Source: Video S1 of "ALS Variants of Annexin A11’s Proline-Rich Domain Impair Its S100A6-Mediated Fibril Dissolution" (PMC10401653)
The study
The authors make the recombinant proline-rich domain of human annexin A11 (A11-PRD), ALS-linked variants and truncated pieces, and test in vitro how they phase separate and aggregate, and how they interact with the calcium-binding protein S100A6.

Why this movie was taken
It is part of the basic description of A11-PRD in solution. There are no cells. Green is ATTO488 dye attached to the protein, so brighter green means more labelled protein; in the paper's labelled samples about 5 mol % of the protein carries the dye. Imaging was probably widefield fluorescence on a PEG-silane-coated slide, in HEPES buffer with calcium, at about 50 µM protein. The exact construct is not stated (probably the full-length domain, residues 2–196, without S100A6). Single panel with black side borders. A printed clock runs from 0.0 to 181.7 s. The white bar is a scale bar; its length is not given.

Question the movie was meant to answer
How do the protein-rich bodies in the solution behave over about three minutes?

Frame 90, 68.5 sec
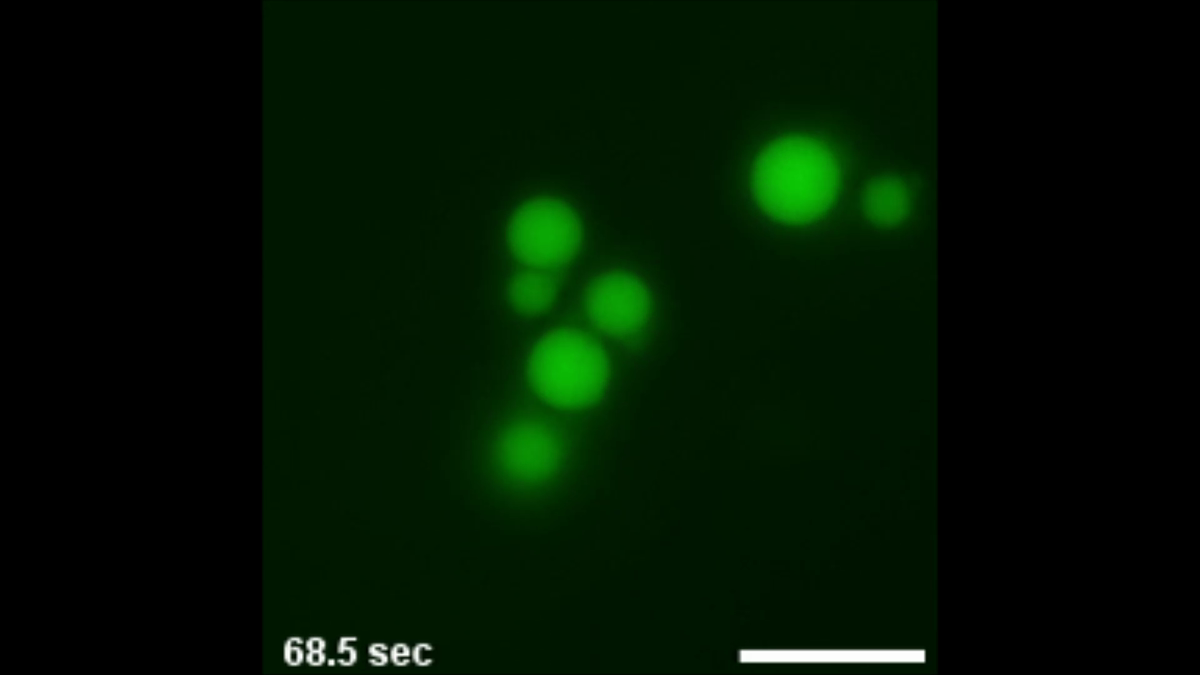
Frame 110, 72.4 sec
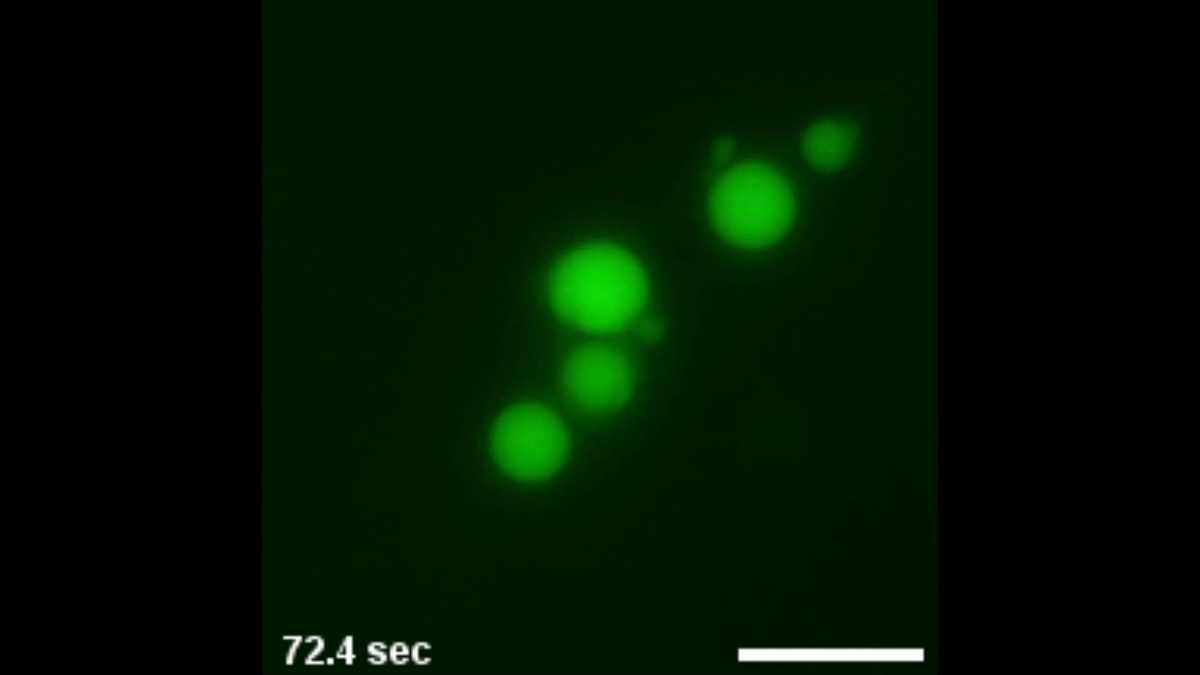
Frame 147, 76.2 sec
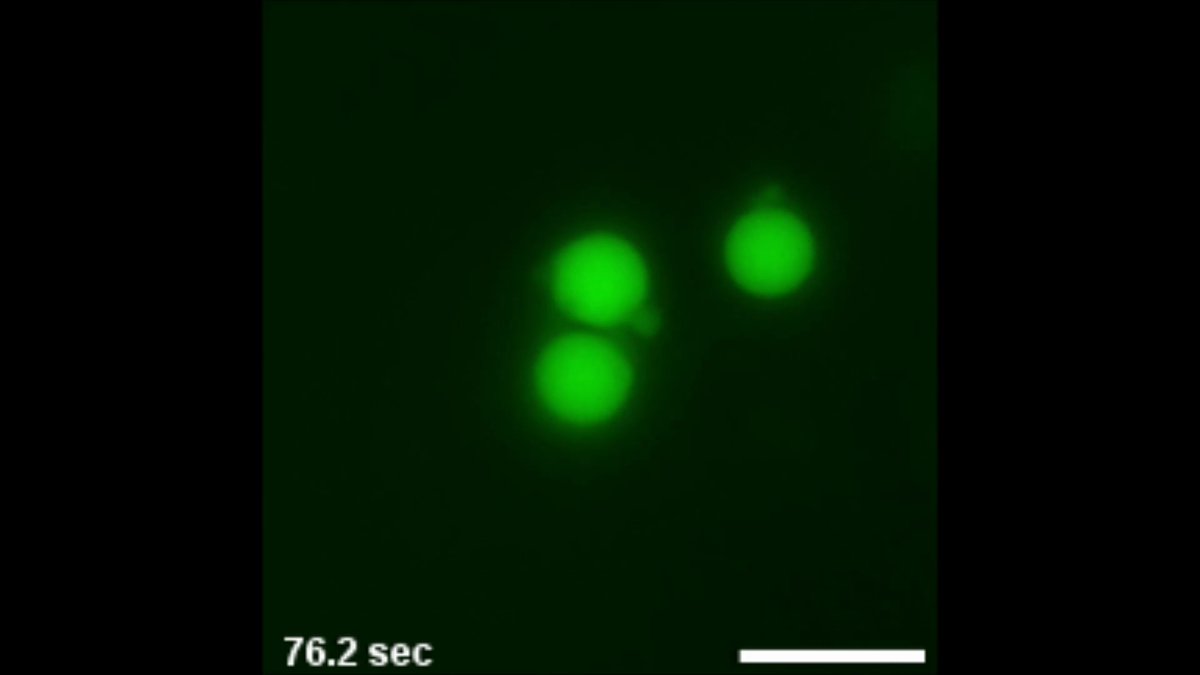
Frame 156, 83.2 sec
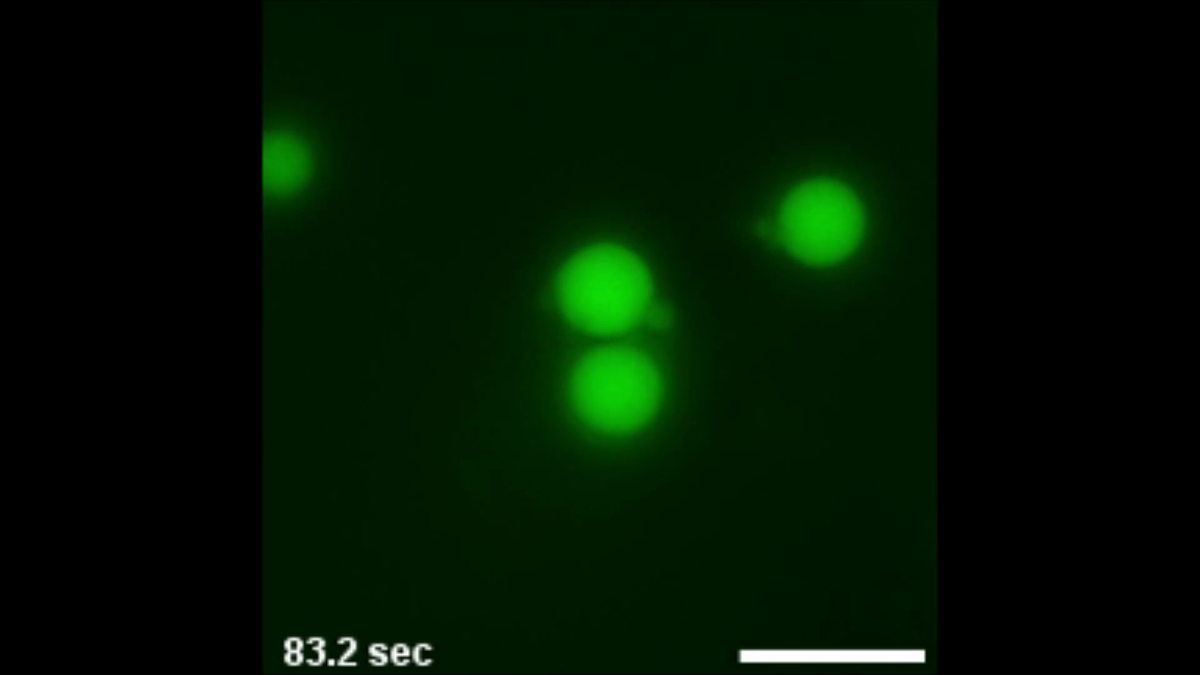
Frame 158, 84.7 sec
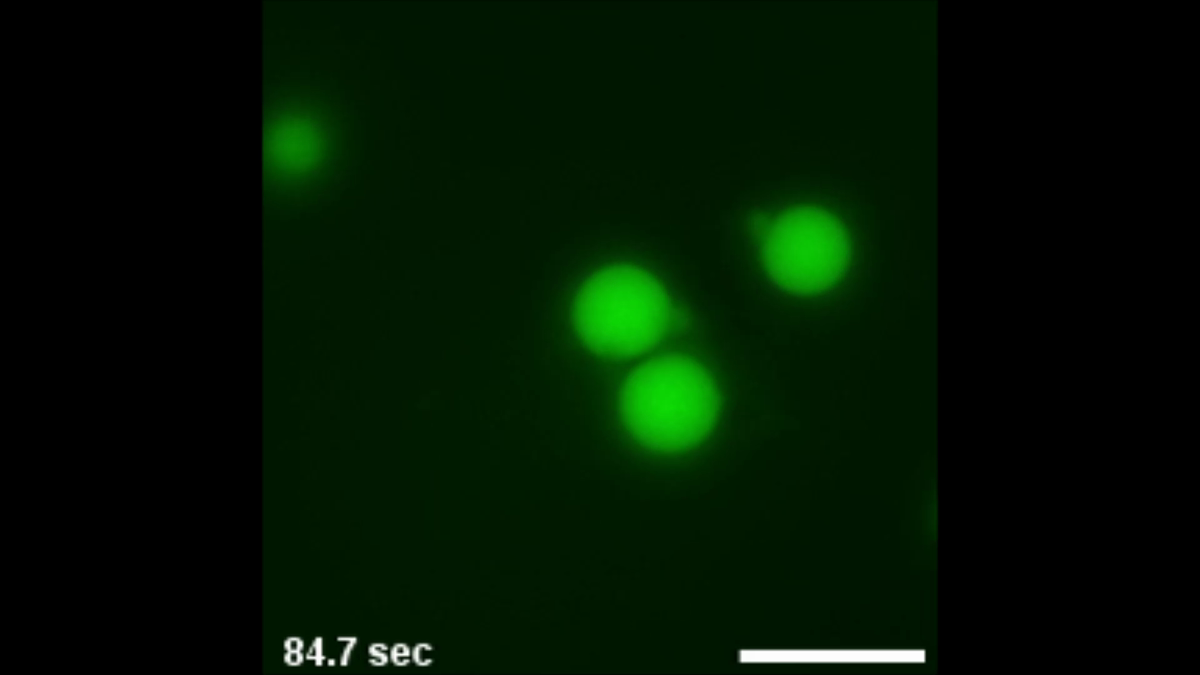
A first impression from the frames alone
In all three observed cases a newcomer fuses before the long-standing neighbour, so contacts seem to fall into fast and resistant classes. The central pair sat side by side unmerged from about 23 to 70 s. Its smaller member then merged with a droplet from the tumbling cluster (70.1-71.6 s), and its larger member merged with the third droplet (73.2-73.9 s), rather than the two merging with each other. At 120.9-121.7 s the isolated droplet, just arrived, merged with the lower droplet while that droplet's neighbour of about 47 s was still separate. The same droplet can therefore fuse quickly at one site and resist at another, so the barrier belongs to the contact and not to bulk viscosity or hardening of the droplet. This could be survivor selection (only contacts with a spacer or adhesive patch last) or real ageing of a contact (adsorbed chains forming a skin). Three events are few, and they are not independent.

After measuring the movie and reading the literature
Bound droplet pairs wait while members fuse elsewhere
In one film, two pairs of protein droplets stayed locked side by side for about 46 and 50 seconds until a member fused with another droplet, but the film does not show that the waiting droplets touched, and five fusions are too few to prove fast and resistant kinds of contact.

The reader's ordering is real but its reading is too strong. Contact could not be tested in this widefield film, no second movie exists, and the only test of fast and resistant classes came out null (p=0.23 or 0.40). That test rests on six linked durations and excludes nothing.

What is seen is pairing without fusion. Two pairs stayed side by side for about 46 and 50 s, and a third for the last 61 s. Their distances vary by only 1-2 px, while a nearby unbound droplet changes distance by 13-14 px per exposure. So the pairs are bound. The droplets are also liquid: joined shapes round up within one to three exposures, and members of both waiting pairs fused elsewhere within seconds. Hardening of the whole droplet is therefore not the barrier, and this part of the reader's inference stands.

In 2 of the 3 events the partner was a newcomer. In the second it was not: that droplet first neared the pair at 40 s, wandered, and stayed close for about 6 s before fusing. Two further fusions belong in the count. A satellite already beside the first newcomer merged by 72.4 s, and the long-standing neighbour in event 3 merged one exposure after the newcomer. A contact about 50 s old thus gave way readily, against ageing.

Whether the waiting droplets touched is unknown. Their apparent gaps are 14 and 10 px, and simulated touching spheres mostly read smaller gaps and brighter junctions. Against this, two partners one exposure from fusing read the same 10-12 px. The third pair is just as rigid with a clearly open 21 px gap, so a fixed distance does not prove contact. It may mean a spacer, or for that slow pair attachment to the slide.

All five fusions fall in two bursts, which could mean that one merger sets off the next or only that crowding brings chances together. One neighbour contact survived two adjacent mergers. Cause and mechanism are untested.

The paper says droplets often coalesced and presents the film as fusion. Figures 1 and 2 show static droplets and FRAP only. The nearest paper I opened, on cold-formed FUS LC condensates, has liquid droplets that adjoin without merging, but as a state of the whole sample. What is left as new is one droplet fusing at one site and waiting at another, in one film. I rate it a new case of a known kind, of modest interest; confocal stacks and many timed pairs would decide it.

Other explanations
(a) A spacer or adhesive patch at particular contacts (about 20%; it would be one way to produce the best explanation). For: fixed gaps, including the open G-H gap; dim satellites beside B/F and D. Against: no spacer is resolved between A and B; satellites sit at the side.
(b) Fusion triggering fusion (about 10%). For: all 5 scored fusions fall in two bursts (70-74 s, 121-122.4 s); S and E-F go within one exposure of another merger. Against: F-A survived two neighbouring mergers (S at 72.4 s, A+C at 73.9 s); arrival of a newcomer is confounded with it.
(c) Ageing contact or skin (about 7%). For: the oldest neighbours outlast new arrivals. Against: E-F, about 50 s old, fused one exposure after D-E; hazard test null.
(d) Chance projection or both droplets stuck to the slide (about 3%). Against: A-B and E-F move and turn as units. For G-H, which moves little, surface attachment remains possible, although its distance varies less (0.8 px per frame) than either droplet moves (2.8-4.8 px).

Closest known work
NEAREST, PMC8811844 (opened): FUS LC condensates formed cold lie juxtaposed and distinct while liquid, with a different interface structure. Same: liquid droplets side by side unfused. Differs: a whole-sample state set by temperature. Left as new: the same droplet fusing at one site while waiting at another, in one movie.
PMC11788481 (opened): simulated kinetic arrest of merger by slow sticker exchange. Same: a merger barrier; differs: simulation, not contact by contact.
PMC8924231 (opened): simulated race between maturation and coalescence; differs: bulk ageing, not seen here.
PMC8758715 (opened): commentary on MEG-3 clusters as Pickering agents that stop PGL-3 coarsening; differs: an added protein, no mixed fast and slow contacts.
PMC11243323 (opened): long coalescence times and particle coats at liquid interfaces; differs: oil-water, millimetre drops.
PMC10634317 (opened): annexin A7 PRD droplets; no fusion waiting times in the passages read.
PMC13183982 (opened): condensate fusion dynamics; no match for lag or contact time. PMC8514506 (abstract only): fusion rate of touching droplets.

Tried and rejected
A+B fusing in event 1: rejected by merged radius and position. Calibrating true radius from brightness or fusion volumes: inconsistent; A+C and D+E merged radii came out near or below expectation, the final droplet (69 px, saturated) above its expected 66. S as a control for contact: the gap reads -1 to -5 px, so the measure can return overlap, but S may lie at another height. The frame-83 dip in a check used the wrong droplet and was discarded. The E-F angle range in a check (23 degrees) stops at a missing detection; a check is used. B's growth from 20-24 to 33 px at 19-24 s: an earlier fusion or refocusing, unresolved. My earlier view that G-H was mere proximity was changed by the a check controls.

